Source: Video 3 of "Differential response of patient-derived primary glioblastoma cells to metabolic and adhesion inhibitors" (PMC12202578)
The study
The authors grow primary stem-like cells from spatially separate regions of human glioblastomas, graded at surgery by 5-ALA fluorescence (strong core, weak rim, non-fluorescent margin). They test the cells with a FAK inhibitor (GSK2256098) and an F0F1 ATP synthase inhibitor (Gboxin).

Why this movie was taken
It is a pre-treatment recording. The label in the frames reads "Patient B (W weak fluorescent) prior to treatment": line W, from the weakly fluorescent tumor rim of patient B, IDH-wild type, with no drug added. Cells sit on soft, matrix-coated PDMS (shear modulus about 1.5 kPa, in the range of brain tissue) in serum-free medium. It is a single-panel, greyscale, transmitted-light view with no fluorescent marker; "weak fluorescent" refers to the tissue at surgery, not to this image. The methods give one image every 10 min on a Zeiss Axio Observer Z1; no clock is printed. The white bar is a scale bar with no printed length (100 µm in the related figure; not confirmed here).

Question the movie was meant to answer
How do cells of this line behave on the soft substrate before any drug is given, in shape, attachment, movement and number?

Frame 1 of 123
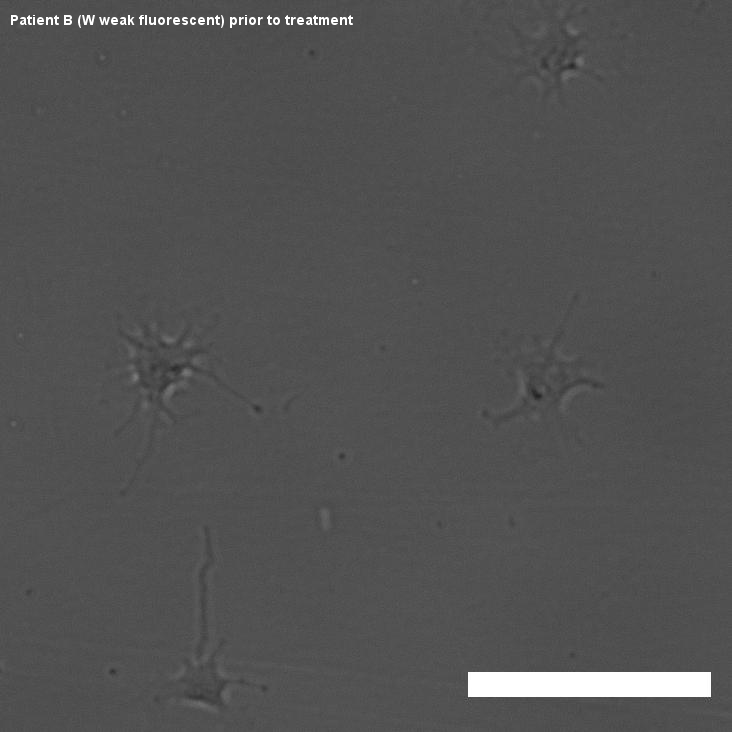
These are glioblastoma stem-like cells from the weakly fluorescent tumor rim, spread on a matrix-coated gel about as soft as brain. Cells of this kind grip matrix through integrin adhesions, where FAK relays signals that govern adhesion turnover. Actin and microtubules push out and support thin processes, while myosin pulls on the anchored ones, and mitochondrial F0F1 ATP synthase supplies part of the ATP. The study's two inhibitors target FAK and that synthase, so this drug-free recording sets the baseline for shape, attachment, movement and number.

Four well-separated cells are attached and alive-looking, none rounded up for division or visibly blebbing. All four are star-shaped, with many fine processes radiating from a compact body, so they have no clear front yet and are probably probing the gel in several directions. The membrane curves inward between processes, as expected when a contractile cell is held at a few adhesive points. The left cell ends a slender process in a dense knob, possibly a small adhesive or growth-cone-like tip. The bottom cell sits at the end of a slightly kinked strand that runs toward the left cell without reaching it. The strand keeps an even width instead of tapering like the cells' own processes, so it may be a fiber or groove of the gel and not part of the cell. A single frame cannot settle that, nor show whether any cell is moving.

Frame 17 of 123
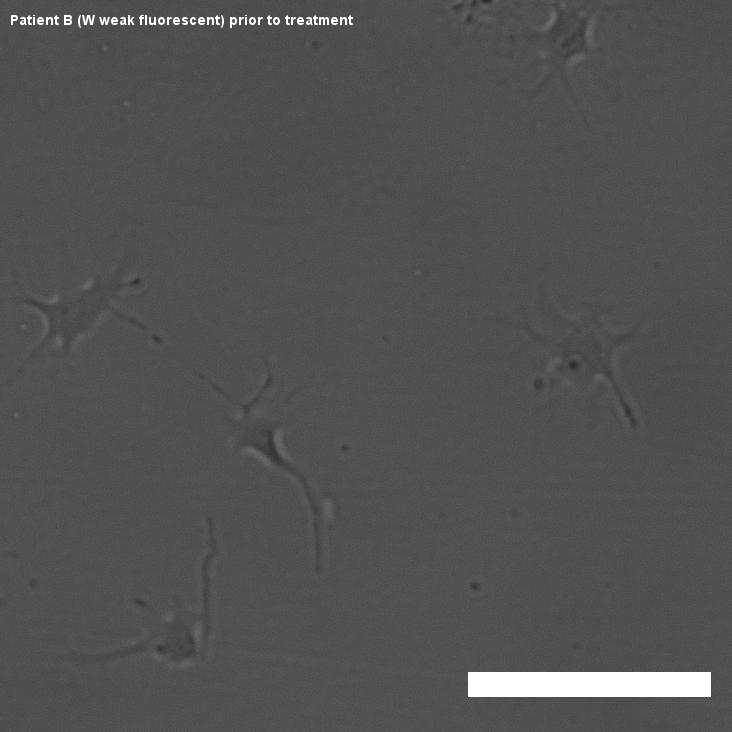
The star-shaped cell on the left has divided, so the drug-free line is proliferating on this soft gel. Within about 30 minutes it had pulled in its arms and rounded into a dense, bright-edged sphere, keeping a few knob-tipped strands that probably still tethered it to the matrix. In mitosis, cells generally dismantle most adhesions while cortical actomyosin and osmotic pressure round them. It was still one sphere at 50 minutes, had cleaved into two touching bodies by 60, and by 80 the daughters were re-spreading and moving apart. The thin, beaded thread between them is probably the intercellular bridge, the bead perhaps its midbody. It now looks interrupted midway, but abscission is unconfirmed. The lower daughter has grown a long process away from its sister.

The right-hand cell repeatedly extends and withdraws arms with little net travel, so protrusion alone is not producing migration. The bottom cell slides about 0.2 scale bar up beside the kinked strand and grows a new side process, while the strand keeps its shape and place even where the cell has uncovered it; the strand therefore more likely belongs to the gel than to the cell. A compact, elongated cell dips into view at the top edge and leaves again, and another begins to edge in there.

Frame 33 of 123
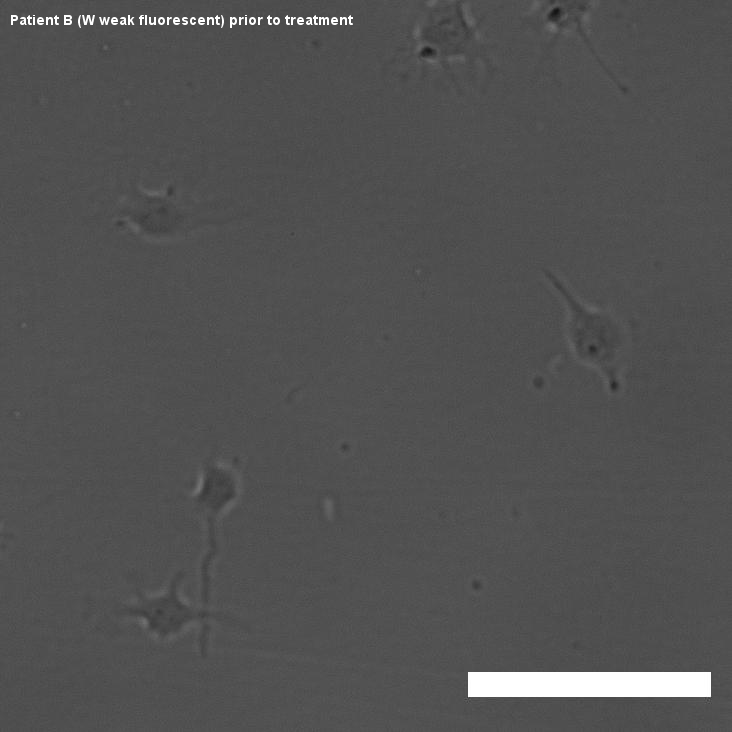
The division completes in this interval: the daughters lose their last connection roughly 90 to 100 minutes after the previous note. The thread had looked continuous again in between, so the gap noted earlier was probably just a faint stretch. It then parts near the upper daughter, and its beaded remnant shortens into the lower one within 20 to 30 minutes. That fits abscission followed by bridge retraction, though traction from the separating daughters could have snapped it.

Both daughters now migrate. The upper one travels about half a scale bar, swapping arms for new ones as it goes; the lower withdraws its long process and heads toward the bottom cell.

The bottom cell again moves independently of the kinked strand and uncovers its lower end, which meets a faint line running across the gel. The strand is therefore probably a fiber or groove on the gel, and the lower daughter now touches its upper end.

The right-hand cell becomes bipolar but hardly travels. At the top another cell enters, raising the count in view by migration, not by a division seen here.

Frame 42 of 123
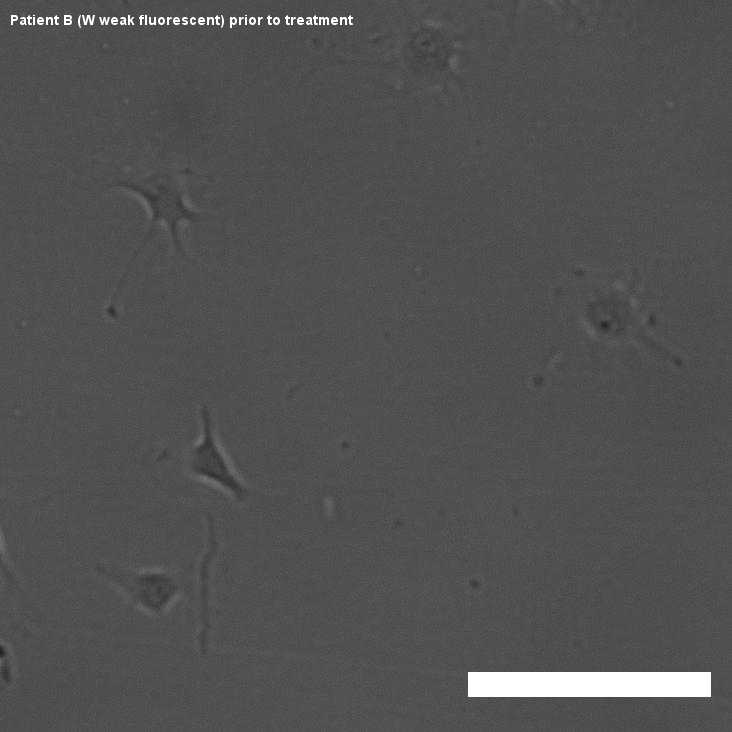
The cells keep remodeling their arms, yet over about 90 minutes most bodies shift by no more than about a cell width: they are exploring without persistent migration. The lower daughter shows this best. It lets go of the kinked strand within about 20 minutes, becomes four-cornered, draws out into a spindle, then turns its long axis by roughly a right angle, ending close to where it began. Actin-driven protrusion at new sites, with myosin releasing and pulling in old arms, would explain such quick changes of axis; the adhesion turnover this needs is where FAK would act, though neither is visible here.

The bare strand keeps its shape, strengthening the view that it belongs to the gel. The bottom cell withdraws the arm crossing it.

The upper daughter sends out a slender process whose knobbed tip then stays put for about 30 minutes, suggesting anchorage. The right-hand cell loses its bipolar shape and later grows a new arm. No cell divides; one largely leaves at the top while others edge in at the left, so changes in number here reflect movement.

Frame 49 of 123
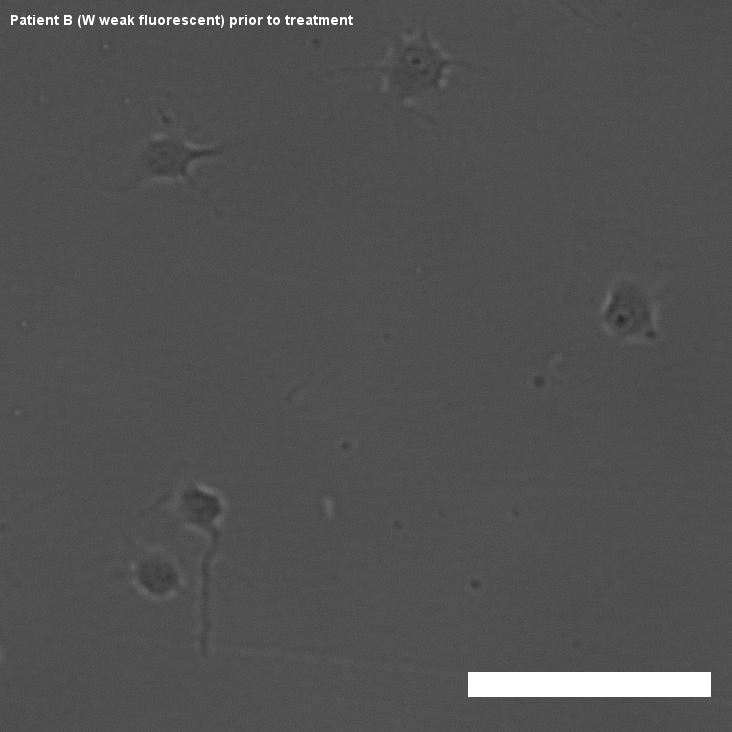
Three of the five main cells have pulled in their arms and become compact, so over these 70 minutes contraction and release outweigh protrusion. The lower daughter shows how fast this switches: its spindle shortens to one knob-tipped arm, then a disc within about 30 minutes; 20 minutes later it has a long process on the opposite side, which thins and is largely withdrawn by now. Such arms are probably short-lived probes whose adhesions fail to mature before myosin pulls them back. The cell has settled against the strand's end, perhaps gripping it.

The bottom cell tries the upper left, briefly reaches over the strand, then points lower left before rounding with fine strands left. It and the compact right-hand cell stay pale with internal structure visible, unlike the dense, bright-edged sphere of the cell that divided, so transient retraction is likelier than mitosis.

The upper daughter gives up its knob-tipped anchor, and its body moves away from it by about a cell width. No division occurs; cells leave at the left edge.

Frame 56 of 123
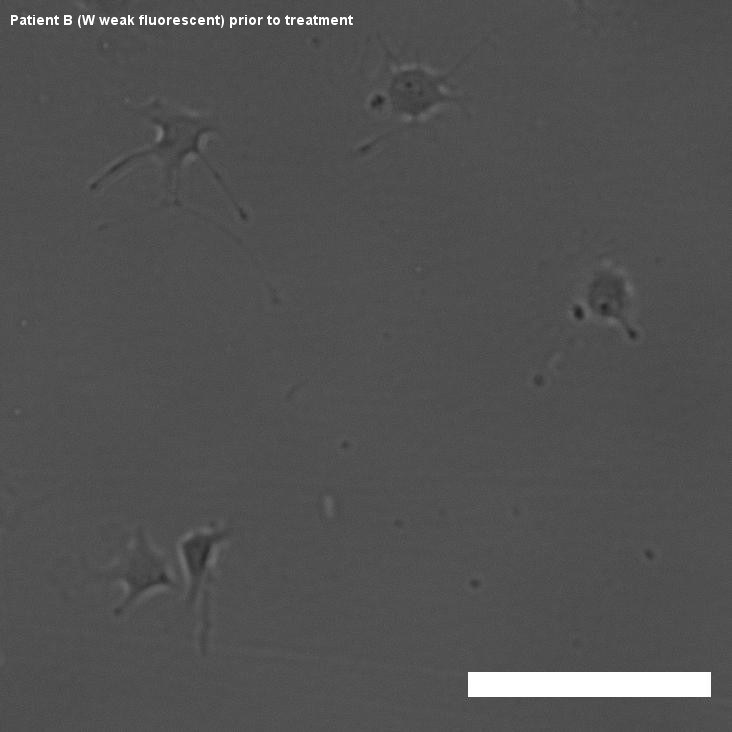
The compaction reverses: the bottom cell re-spreads into a single star-shaped cell without dividing, so its rounding was transient retraction. It reaches across the strand within 10 minutes, extends a long arm the opposite way by 40 minutes, then replaces that with shorter arms. It also presses against the lower daughter for a time, but a gap has reopened by now, so that contact does not hold them together.

The upper daughter reorganizes most. It draws out a long process toward the top within 40 minutes, largely withdraws it over the next 20 to 30, and builds two thick, knob-tipped arms on the opposite side. Its very fine, forked threads probably probe ahead of it or remain attached to matrix. Actin-driven outgrowth and myosin-driven retraction would permit this rapid reversal of polarity.

The lower daughter's body shifts about a cell width along the strand, perhaps using it as a guide. The top and right-hand cells extend knob-tipped arms but move little. No division occurs.

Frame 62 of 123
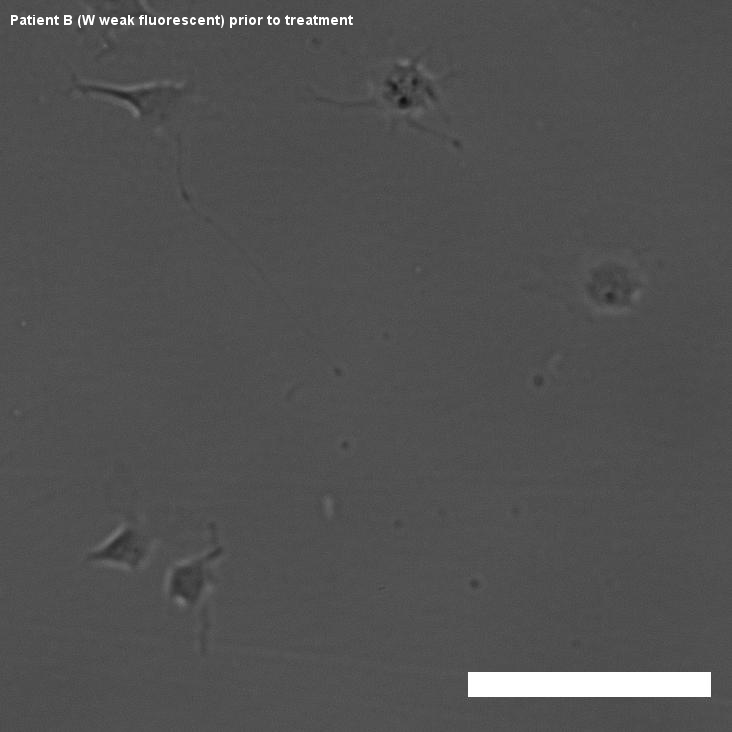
The cells keep breaking contacts without losing their hold on the gel. The lower daughter and the bottom cell press together for about 20 to 30 minutes, then part by roughly a body width, so this renewed touch again fails to bind them. The lower daughter twice sends an arm across the strand and pulls it back; its body slides along and uncovers the strand's end, which still looks fixed to the gel.

The upper daughter replaces its two thick arms with a new leftward one and becomes a spindle, yet its thread stays pinned near the old fork point. Beyond it, the thread's tip advances over a third of a scale bar while the body moves away. That favors active outgrowth, probably microtubule-supported, over a passive retraction fiber.

The right-hand cell retracts its arms into a disc. The top cell compacts too, exposing dark inclusions, possibly vesicles; it keeps short arms and lacks the bright edge seen at the division, so retraction is likelier than mitosis. Another cell enters at the top; none divides.

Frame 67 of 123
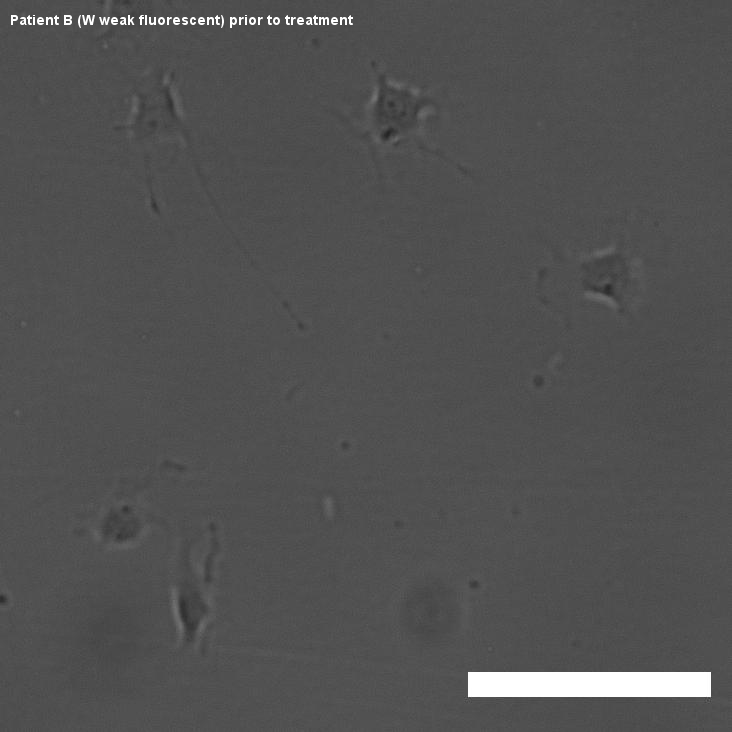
The compact cells re-spread over these 50 minutes, showing again that rounding here is often temporary retraction. The top cell flattens into a polygon with new arms. The right-hand disc sends out spikes, tries one arm and drops it, then forms a faint curved margin that may be a thin lamella.

The upper daughter swaps its leftward arm for a knob-tipped downward one over about 30 minutes. The leftward arm shortens as the new one grows, so one end probably gives up material as the other builds. Its long thread shifts off the old pinned point within 10 minutes, and the bend there straightens out over the next 20 to 30, as a fiber under tension would. The tip then backs up by about a quarter scale bar, mostly in the last 20 to 30 minutes, so the earlier outgrowth has reversed, probably as tip adhesions yield to pulling.

Beside the bare strand, one cell extends arms from both ends, withdraws them, and becomes a spindle alongside it. Its neighbor compacts with faint processes ahead. No attached cell divides; the new blurred disc lies out of focus and is not counted.

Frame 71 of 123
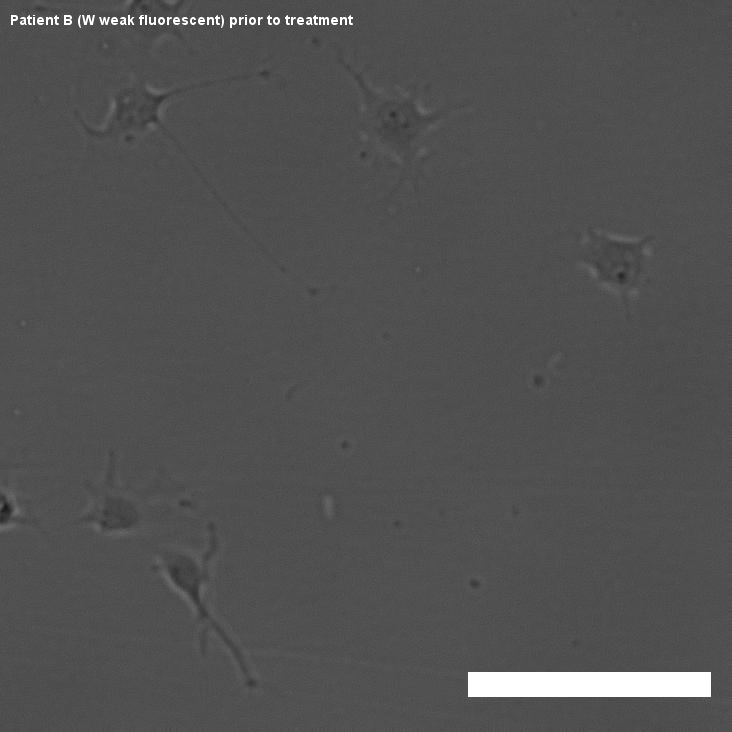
The cells again rebuild their polarity faster than they travel. Beside the bare strand, the spindle becomes angular and turns across it within 20 minutes, then drives a long process down and away over the next 20. The body slides only slightly the other way, and the strand stays fixed. Growth at this speed fits actin-driven protrusion with microtubules stiffening the shaft. Its compact neighbor extends and withdraws one knob-tipped arm, then raises another, its body almost still.

The upper daughter pulls in its downward arm within 20 minutes, compacts, then grows opposing arms, the right one nearly half a scale bar long. Its long thread backs up by about a tenth of a scale bar in the first 10 minutes, then its tip holds and forks. By 30 minutes a very fine filament reaches nearly a fifth of a scale bar beyond it, but this is gone 10 minutes later. The tip has probably regained some grip and is sampling again, not simply being reeled in.

The right-hand cell loses its curved margin within 10 minutes, so any lamella there was short-lived. The top cell bristles with fine spikes before favoring one upper-left arm. No attached cell divides; others enter at the left and top edges, and the blurred disc vanishes, consistent with something floating.

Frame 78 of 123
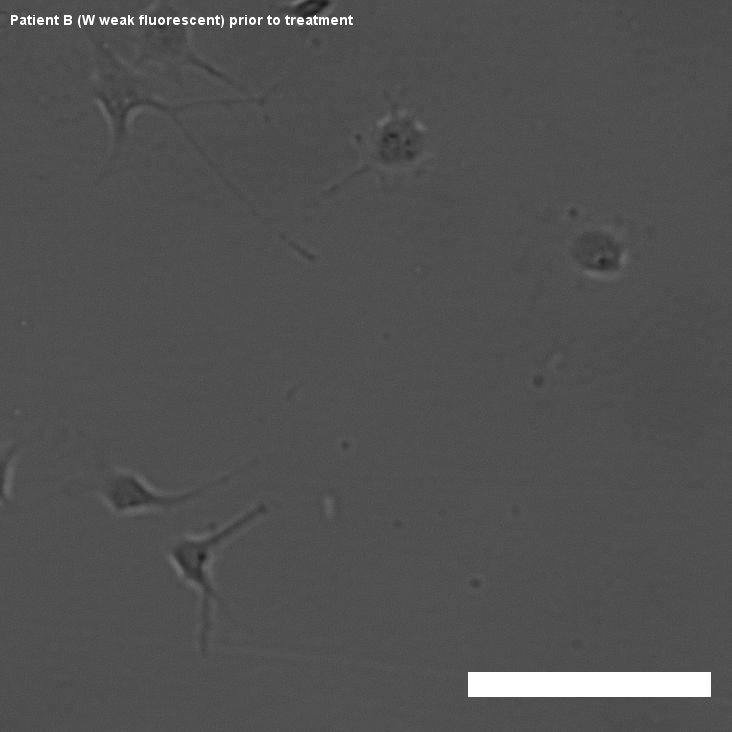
Polarity spreads through some of the cells while others lose it, again with little travel. The cell on the bare strand first lengthens its lower process for 10 minutes and then loses it within the next 20. It becomes triangular and then four-cornered while a finer process regrows on much the same line, and in the last 10 minutes it drives out a thick, blunt-tipped arm on the opposite side. The neighbor, spiky and compact for most of the interval, grows one long arm in the last 20 minutes. Both arms point the same way; a shared cue is possible, but two cells cannot show it.

The upper daughter's long thread did regain grip and then growth: its tip advances about a fifth of a scale bar over 50 minutes, then retreats about as far in the last 20, mostly in the final 10, its end thickening as if material gathers there. A newcomer's process now reaches or crosses the tip of its right arm.

The top and right-hand cells become discs, mostly in the last 20 minutes. Earlier rounding reversed, so retraction is likelier than mitosis. No cell divides; entries at the top edge add to the count.

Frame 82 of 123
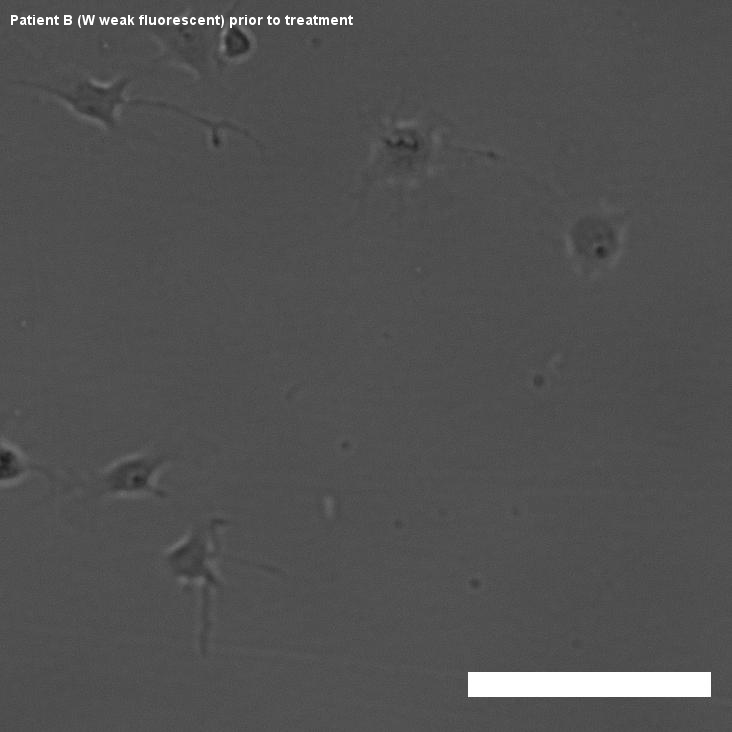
The cells keep swapping arms within tens of minutes, and that speed weakens my suggestion of a shared cue. The cell on the bare strand pulls its thick arm back to a stub in 10 minutes, lines up as a spindle, then sends out three arms and withdraws one. Its neighbor becomes bipolar and collapses within 20 minutes. Both bodies barely travel, and the strand stays fixed.

The upper daughter loses its long thread: the knobbed tip retreats more than half a scale bar, ending as a stub near the fork. The tip's adhesions have probably failed under myosin-driven pulling, while material returns toward the body. The body inches the other way and a new opposite process appears, turning the cell into a spindle.

The right-hand disc grows and retracts two arms; the top cell re-spreads with spikes and a new arm, so neither was in mitosis. A compact newcomer moves about a third of a scale bar to the faint top cell, either crawling or loosely attached and drifting. No cell divides.

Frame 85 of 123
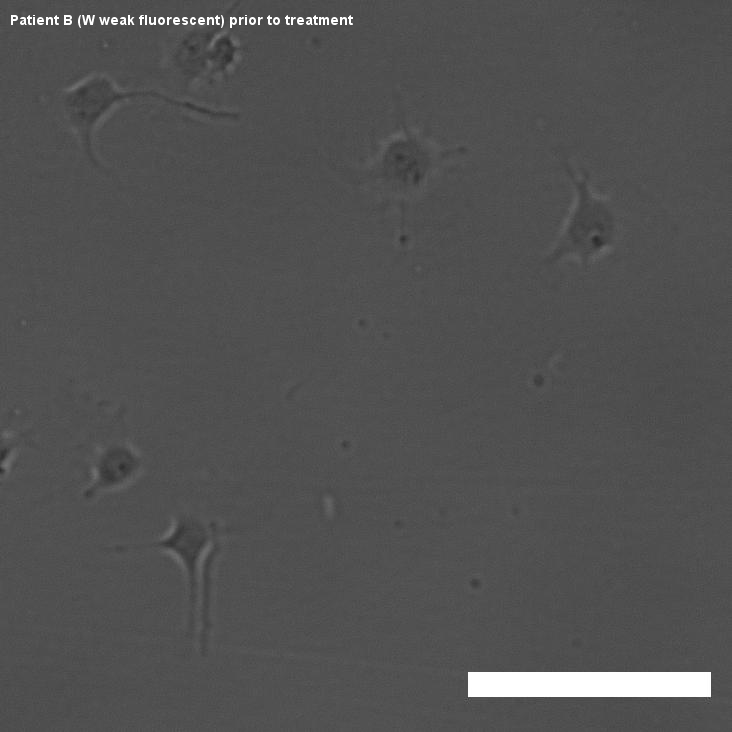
The cells reset their axes again within 30 minutes. The one on the bare strand withdraws its arm across it within 10 minutes, then grows a new process beside it, about a third of a scale bar long, in the next 20. The strand may steer this growth by contact guidance, although this cell has crossed it often. Its neighbor reverses direction faster still: one long arm collapses as another forms on the opposite side within 10 minutes, then that one shrinks to a knob. Myosin-driven retraction at one end probably frees membrane and actin for the other.

The upper daughter absorbs the thread's remaining stub and swaps its opposite arm for a curved downward one. The compact newcomer briefly reaches its fork, then withdraws and becomes ragged; such active protrusion favors crawling over the drifting I considered. The right-hand disc elongates with arms, while the top cell replaces one arm with another. No cell divides.

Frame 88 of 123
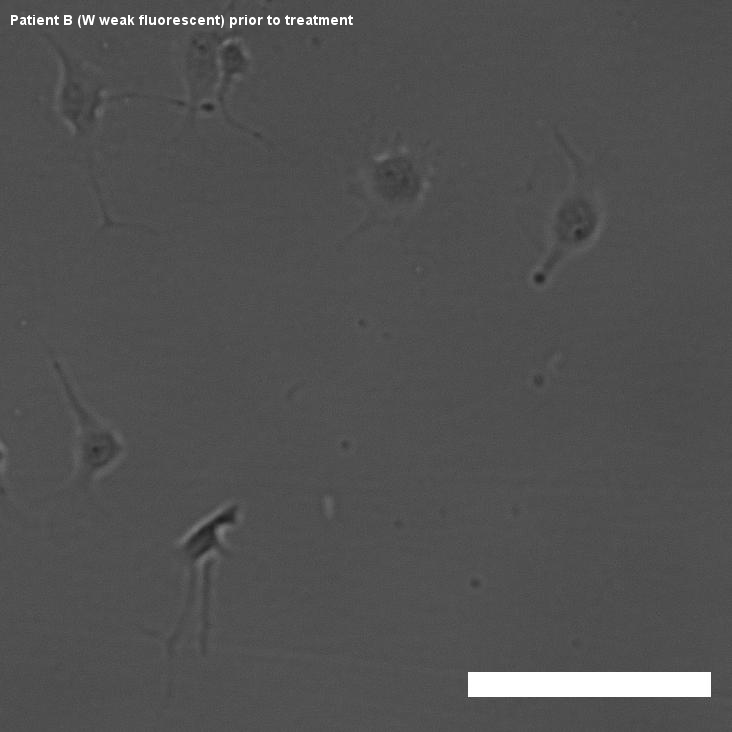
The cells switch from probing to elongating, with several driving out processes over these 30 minutes while their bodies barely travel. The cell on the bare strand drops its left arm within 10 minutes, leans into a new arm on the upper right, and ends angular and thick, probably pulled taut between its attachments. Its lower process, which ran beside the strand, now bends away and forks past the strand's end. That weakens my contact-guidance suggestion: the strand may lend support, but does not dictate the path.

Its neighbor rounds within 10 minutes, then sends up a tapering process over a third of a scale bar long in the next 20, another reversible rounding.

The upper daughter extends its downward process by about a quarter scale bar, with a forked tip that may be sampling two directions. Its right arm meets processes of the faint top cell and the newcomer at a dense knob; whether they adhere is unclear. The right-hand cell drops a brief side arm and becomes bipolar. No cell divides.

